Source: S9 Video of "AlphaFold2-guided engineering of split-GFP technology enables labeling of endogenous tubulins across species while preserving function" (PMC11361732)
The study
The authors design a way to label tubulin made from its own gene. A short piece of split GFP (GFP11, flanked by linkers; "GFP11-i") is inserted into an internal loop of the tubulin, and the rest of GFP (GFP1-10) is supplied separately; the two must join to fluoresce. They test it in C. elegans and in mammalian cells.

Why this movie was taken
It is part of the tests of germline-specific labelling. It shows a live C. elegans embryo, starting as a single-cell zygote (P0), dissected from its mother. Genotype: tbb-2 (gfp11-i); glh-1::t2a::gfp1-10, so the beta-tubulin TBB-2 is tagged and GFP1-10 is made in the germline and early embryo. Green: TBB-2 (GFP11-i), microtubules and unassembled tubulin. Magenta: histone-mCherry, chromatin. Single panel, spinning-disk confocal, one frame every 60 s for 24 min; printed clock in min:s. The related figure uses averaged z-projections. No scale bar is visible in the frames shown.

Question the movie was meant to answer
Where is the labelled tubulin, and how do it and the chromatin change over time in the early embryo?

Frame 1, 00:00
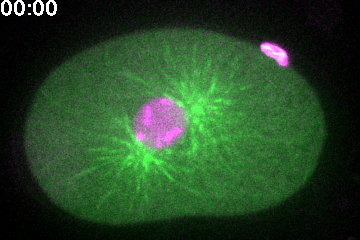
This one-cell C. elegans zygote (P0) is preparing its first mitosis, probably in late prophase. Its centrosomes nucleate microtubules from α/β-tubulin dimers; these arrays position the nuclei, then build the spindle. In wild-type embryos, cortical forces pull that spindle toward the posterior, so division yields a larger AB and a smaller P1. TBB-2 fluoresces only where its GFP11 insert has joined GFP1-10, so the movie tests whether tagged β-tubulin enters these arrays as chromatin goes through division.

Labelled TBB-2 already assembles into microtubules: two asters flank the nuclear region and send fibres deep into the cytoplasm, over a diffuse signal that is probably mostly unassembled tubulin. The nuclear envelope still seems to be a barrier, because tubulin is depleted inside while histone fills a round nucleoplasm containing condensed chromatin clumps. Only one nuclear outline is resolved; since maternal and paternal pronuclei normally stay separate until envelope breakdown, they may overlap along the viewing axis.

The centrosome pair lies oblique to the long axis, so centration and rotation are probably unfinished. The compact histone-rich body at the surface is most likely a polar body from meiosis. Polar bodies usually mark the anterior, making the opposite end the probable posterior.

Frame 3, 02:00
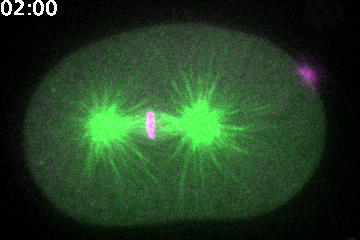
P0 has gone from prophase to metaphase in two minutes. By 01:00 the nuclear envelope had become permeable: the diffuse nucleoplasmic histone was gone and TBB-2 filled the former nuclear space around scattered chromosome clumps. Spindle microtubules, probably captured by kinetochores along the chromosomes (C. elegans chromosomes are holocentric), have since aligned the chromatin into one narrow plate, with no sister separation yet.

The asters now hold far more TBB-2, as expected when maturing centrosomes recruit more γ-tubulin and nucleate more microtubules. The dimmer cytoplasm fits free dimers being drawn into polymer, though bleaching could contribute.

The centrosome pair rotated onto the long axis, supporting the earlier reading that rotation was unfinished. The spindle was near mid-cell at 01:00, then lengthened as both poles and the plate moved away from the polar-body end. This fits posterior displacement, which in wild type comes from stronger posterior cortical dynein pulling through GPR-1/2 and LIN-5. Tagged TBB-2 thus joins a working spindle.

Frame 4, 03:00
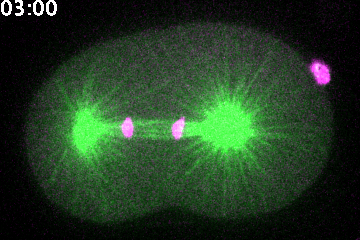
P0 has entered anaphase and separated its sister chromatids, so the single plate is now two compact histone masses, one facing each pole. Most of the separation came from spindle elongation (anaphase B): the poles moved apart by a third to a half of their earlier spacing, while each chromatin set came at most about 15% closer to its own pole. In wild type, cortical dynein pulling on astral microtubules drives much of this elongation; a small poleward movement (anaphase A) has also been reported in this zygote (PMC12621997). TBB-2 also marks microtubule bundles spanning the gap between the sets, the central spindle, which in other work holds the halves together and contributes to segregation.

The posterior aster has flattened across the spindle axis while the anterior one stays large and round, a known asymmetry attributed to stronger posterior cortical pulling. The spindle remains posterior of mid-cell.

The cortex has indented more deeply on one side, near the anterior chromatin set. This is probably the start of the cleavage furrow, normally positioned by astral and central-spindle signals that activate RhoA and actomyosin.

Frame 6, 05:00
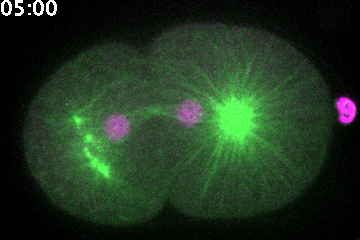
P0 has passed from anaphase into telophase and is dividing. Each chromatin set was still compact at 04:00, then within a minute became a dimmer, round histone-filled nucleus. This shows chromosome decondensation, and the smooth outlines suggest new nuclear envelopes.

The posterior aster has gone from flattened to a broken row of TBB-2 foci across the spindle axis, losing about three quarters of its bright area since 03:00. Its pericentriolar material is probably losing cohesion and being torn apart by cortical pulling through astral microtubules. In other work, posterior material spreads across the embryo's short axis and disassembles faster than the anterior material, and pulling is about 1.5 times stronger posteriorly (PMC5829501). The anterior aster is still round but has also begun to shrink, losing roughly 40% of its bright area, so disassembly has started at both poles and is further along posteriorly.

Furrows now indent both sides, in a plane between the nuclei and posterior of mid-cell, so P1 will be smaller than AB. The central spindle has narrowed to a bundle that bows away from the side where the furrow started earlier, so uneven ingression probably compacted it and pushed it aside. With membrane unlabelled, closure cannot be judged.

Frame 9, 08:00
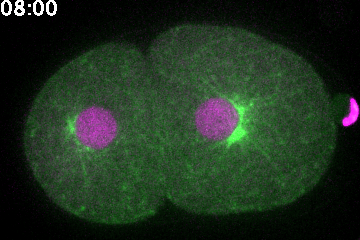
The two daughters, AB (anterior) and P1, have left mitosis and are dismantling its microtubule arrays while rebuilding interphase nuclei. P1's fragmented aster had shrunk by 06:00 to a small focus and a faint cloud; AB's shrank mainly after that, leaving two TBB-2 foci against its nucleus by 08:00. These are probably the separating centrosomes of the next cycle, shedding pericentriolar material and nucleating fewer microtubules. The delay supports later disassembly on the anterior side. Short TBB-2 filaments and cortical spots now appear throughout both cells, so part of the cytoplasmic signal is still polymer.

Diffuse cytoplasmic TBB-2 rose by only about 5%, mostly in AB, as the asters shrank. That fits dimers returning to the soluble pool, but the gain is far smaller than the fall of about a quarter during P0's mitosis. The signal of the whole embryo also kept falling, so bleaching probably masks some of the return and contributed to the earlier dimming.

Both nuclei expanded to about four times their 05:00 volume, if spherical, and exclude TBB-2, showing a restored barrier. Their histone signal did not dilute, which fits nuclear import. Each nucleus moved toward its centrosome, probably drawn by dynein on the envelope.

The central spindle, still kinked away from the earlier furrow at 06:00, was no longer visible by 07:00. This fits late cytokinesis, although abscission cannot be seen.

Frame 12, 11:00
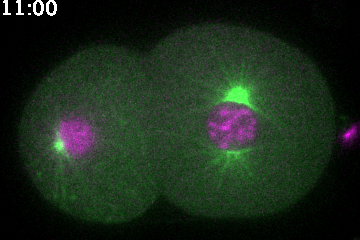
AB has gone from interphase to prophase in three minutes, while P1 lags. AB's two centrosomes were still on the anterior side of the nucleus at 09:00, but by 10:00 they sat on nearly opposite sides, probably moved by dynein on the envelope and at the cortex. Both had gained TBB-2, indicating renewed microtubule nucleation as they mature; the weaker one at 11:00 may simply be leaving focus. Their axis is transverse to the embryo, as expected for AB's coming division.

AB's histone signal was patchy at 10:00 and had resolved into thick threads by 11:00, showing chromosome condensation. The nucleus has enlarged, moved nearer mid-cell and still excludes TBB-2, so its envelope remains a barrier.

P1 shows only one clear centrosome, and its nucleus remains diffuse, though partly defocused at 11:00. In wild type, P1's delay reflects less PLK-1 and CDC-25 plus stronger replication-checkpoint activity. The cytoplasm dims in both cells, so AB's polymer assembly alone cannot explain it.

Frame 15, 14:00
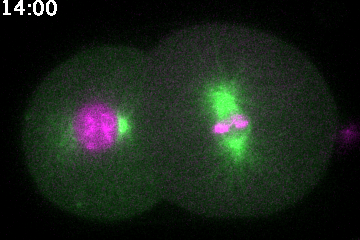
AB has entered mitosis and assembled its spindle while P1 is only in prophase, so the asynchrony is now clear. AB's nucleus stayed round, excluding TBB-2, at 12:00. By 13:00 its chromosomes were compact clumps in a thinned histone background, suggesting the envelope was becoming permeable. Within another minute, TBB-2-rich half-spindles flanked chromatin lined up across the spindle axis. The plate still has a gap, so this is late prometaphase or metaphase; sister separation is not evident. The spindle lies roughly transverse, as the centrosome axis predicted.

P1's chromatin has become coarse and thread-like, resembling AB about three minutes earlier. Its centrosomes now sit on opposite sides of an enlarged nucleus that has moved anteriorly, their axis turning from oblique to nearly anterior-posterior. This fits P1's known nuclear-centrosomal rotation, in which cortical dynein pulls one centrosome toward AB.

AB's diffuse TBB-2 is now dimmer than P1's. Shared bleaching would not readily explain this difference, so spindle assembly probably contributes.

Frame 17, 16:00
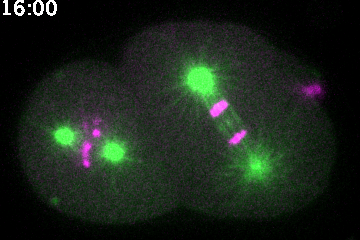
AB has completed chromosome alignment and entered anaphase while P1 has just begun prometaphase, keeping the two to three minute lag. AB's plate closed its gap by 15:00, then split within a minute into two sister sets joined by central-spindle microtubules. The poles moved apart by about half while each set stayed about as far from its pole, so, as in P0, spindle elongation (anaphase B) provided most of the separation. The spindle also skewed by about 25°, from nearly transverse to oblique, carrying one pole over toward P1. This skew will place ABa anteriorly and ABp more posteriorly. It was once attributed to elongation within the confining eggshell, but in other work changing RhoA signalling altered the skew rate without altering elongation, pointing to chiral, counter-rotating flows of the actomyosin cortex (PMC7394549); neither cause is visible here. The polar body turned the same way as AB but P1's axis turned oppositely, so the whole embryo did not simply roll.

P1's nucleus still excluded TBB-2 at 15:00. By 16:00 its nucleoplasmic histone had dispersed, leaving chromosome clumps between enlarged asters that had drawn closer, probably as the nucleus separating them broke down. P1's diffuse TBB-2 fell as its asters grew, strengthening the case that spindle assembly draws down each cell's soluble tubulin.

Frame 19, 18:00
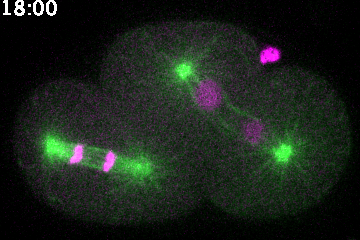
AB has passed into telophase and is dividing, while P1 has completed alignment and entered anaphase about two minutes behind. AB's chromatin had dimmed by 17:00 while still bar-shaped, then rounded into diffuse histone-filled nuclei as chromosomes decondensed and envelopes probably re-formed. A furrow cuts between them beside the polar body, although closure cannot be seen. AB's spindle kept elongating and skewing, mostly by 17:00, placing future ABp over P1 and ABa anteriorly. ABp's aster is shrinking, consistent with mitotic exit. Thin TBB-2 strands still bridge the nuclei, so the central spindle persists.

P1 formed a tight plate by 17:00 and split it within a minute. Its poles moved apart by nearly half while chromatin-to-pole distances shortened only slightly, so anaphase B again dominates. Its spindle lies near the anterior-posterior axis and posterior of mid-cell, fitting the asymmetric division that normally yields larger EMS and smaller P2. Tagged TBB-2 therefore supports spindles along both division axes.

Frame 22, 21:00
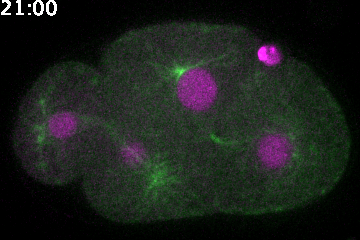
P1 has finished segregation and is dividing into EMS and the smaller P2, producing the expected four-cell arrangement with ABa and ABp. P1's spindle elongated mainly by 19:00, its posterior pole swinging toward ABp. Its chromatin then rounded and dimmed into diffuse nuclei, showing decondensation. The posterior aster flattened into a thin plate by 20:00 and broke into faint TBB-2 foci by 21:00, while EMS's aster stayed radial. This repeats the P0 asymmetry, probably reflecting stronger posterior cortical pulling on weakening pericentriolar material. The furrow deepens mainly from the side away from ABp, and the thinning central spindle bows away from it; closure cannot be judged.

ABa and ABp have entered interphase: their nuclei grew severalfold in volume and exclude TBB-2, and their asters shrank as diffuse TBB-2 recovered. ABp's small centrosome still nucleates long microtubules against its nucleus. AB's central spindle condensed into a short, curved bundle, probably a midbody remnant, which suggests late cytokinesis.

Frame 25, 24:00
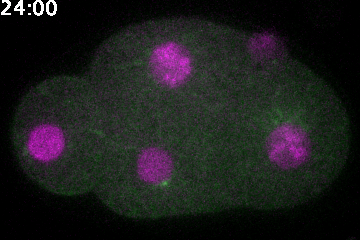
The four-cell embryo now holds two cell-cycle states: the AB daughters are entering prophase while EMS and P2 are in interphase. ABa and ABp histone, smooth at 22:00, turned patchy by 24:00, showing early chromosome condensation in near synchrony about 14 minutes after AB did the same. EMS and P2 histone stayed smooth. Early embryos cycle this fast by alternating DNA replication and mitosis without clear gap phases. ABa showed small TBB-2 foci on its anterior side at 22:00; at 23:00 a bright focus sat at one flank with only faint signal on the other, and at 24:00 only the opposite flank was lit. These are probably two separating, maturing centrosomes coming into focus in turn, not one that crossed the nucleus: the polar body blurred over the same frames, so focus had changed, and lost foci, including ABp's, need not mean disassembly.

EMS and P2 nuclei rounded, grew and moved toward their centrosomes, as after P0's division. P2's nucleus grew roughly two- to two-and-a-half-fold in volume and EMS's appeared to grow about fourfold, probably an overestimate because EMS was out of focus at first. Their asters shrank to small foci, and the central spindle thinned to a short remnant, suggesting late cytokinesis. Diffuse TBB-2 barely changed, ending a few percent below its 22:00 level, while the whole embryo's signal fell by about a tenth, which fits continued bleaching and loss of asters or their focus. Labelled TBB-2 has thus followed two rounds of spindle assembly and disassembly.

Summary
The embryo uses centrosome-nucleated microtubules to segregate chromosomes, then takes those arrays apart and builds them again. P0 began in prophase with two asters (00:00). It aligned its chromosomes by 02:00, separated the sisters by 03:00 and was dividing unequally by 05:00 into larger AB and smaller P1. Spindle displacement and elongation suggest stronger posterior pulling on astral microtubules, although the movie does not measure force. By 08:00 the asters had shrunk and the nuclei had expanded and excluded TBB-2.

AB then led P1 by two to three minutes. AB's chromosomes had condensed by 11:00, and its anaphase was visible by 16:00, with the spindle skewing about 40° in all by 18:00. P1 rotated its centrosomes toward the anterior-posterior axis and entered anaphase by 18:00. ABa, ABp, EMS and P2 were in place by 21:00, though closure was not visible without a membrane marker. By 24:00 ABa and ABp chromatin was condensing again while EMS and P2 remained in interphase.

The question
The movie answers this clearly for location and timing. Labelled TBB-2 marks asters (00:00), mitotic spindles and central-spindle microtubules (02:00–05:00, 14:00–18:00), short interphase filaments (08:00) and small interphase centrosomes (08:00, 24:00), over a diffuse, probably mostly unassembled pool. It is excluded from intact nuclei (11:00) and enters the nuclear space in mitosis. Chromatin condenses, aligns, splits and decondenses in step, and both patterns repeat in AB and P1.

It answers only partly how well labelling reflects all tubulin: untagged isotypes are invisible, and focus, saturation of the asters and bleaching limit intensity comparisons. The study's companion movies help with function: with tbb-1 depleted, an embryo carrying this internal tag still built spindles and reached four cells, whereas one carrying GFP::TBB-2 kept its asters off-centre and did not form a normal two-cell embryo. Signal in AB, a somatic founder, probably reflects maternal supply. Germline specificity needs adult tissues, which are not shown here.

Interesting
1. P0's and P1's posterior asters flattened and fragmented (05:00, 20:00–21:00), whereas AB's poles stayed compact (18:00). Polarized cortical pulling may tear weakening pericentriolar material. I am confident of the shape difference, which also appears in the tbb-1-depleted embryo, and moderately of the cause. In P0, depleting GPR-1/2 removed the dramatic expansion of this material but slowed posterior disassembly only modestly (PMC5829501). Test: repeat that depletion while imaging TBB-2 and SPD-5 in AB and P1, using an SPD-5 tag that preserves flattening, since some tags block it (PMC13643532).

2. Diffuse TBB-2 fell by about a quarter as P0's spindle grew but regained only about 5% afterwards. At 14:00 AB's diffuse TBB-2 was 10–20% below P1's while their cytoplasmic histone was level, suggesting that assembly depletes each cell's soluble dimers. Confidence is moderate, because whole-embryo signal fell by more than half over 24 minutes, so bleaching, defocus or limited GFP1-10 is superimposed. Test: sum full z-stacks at low exposure, with and without brief microtubule depolymerization in permeabilized embryos.

3. At 24:00 P2's nucleus appeared about as wide as EMS's despite its smaller cell, and its histone signal was brighter. Nuclear import or histone loading may not scale simply with cell volume, or P2 may be at a different cycle stage. Confidence is low, since EMS may be off its mid-plane. Test: measure nuclear volume and total histone in 3D, alongside a PCNA cell-cycle marker.

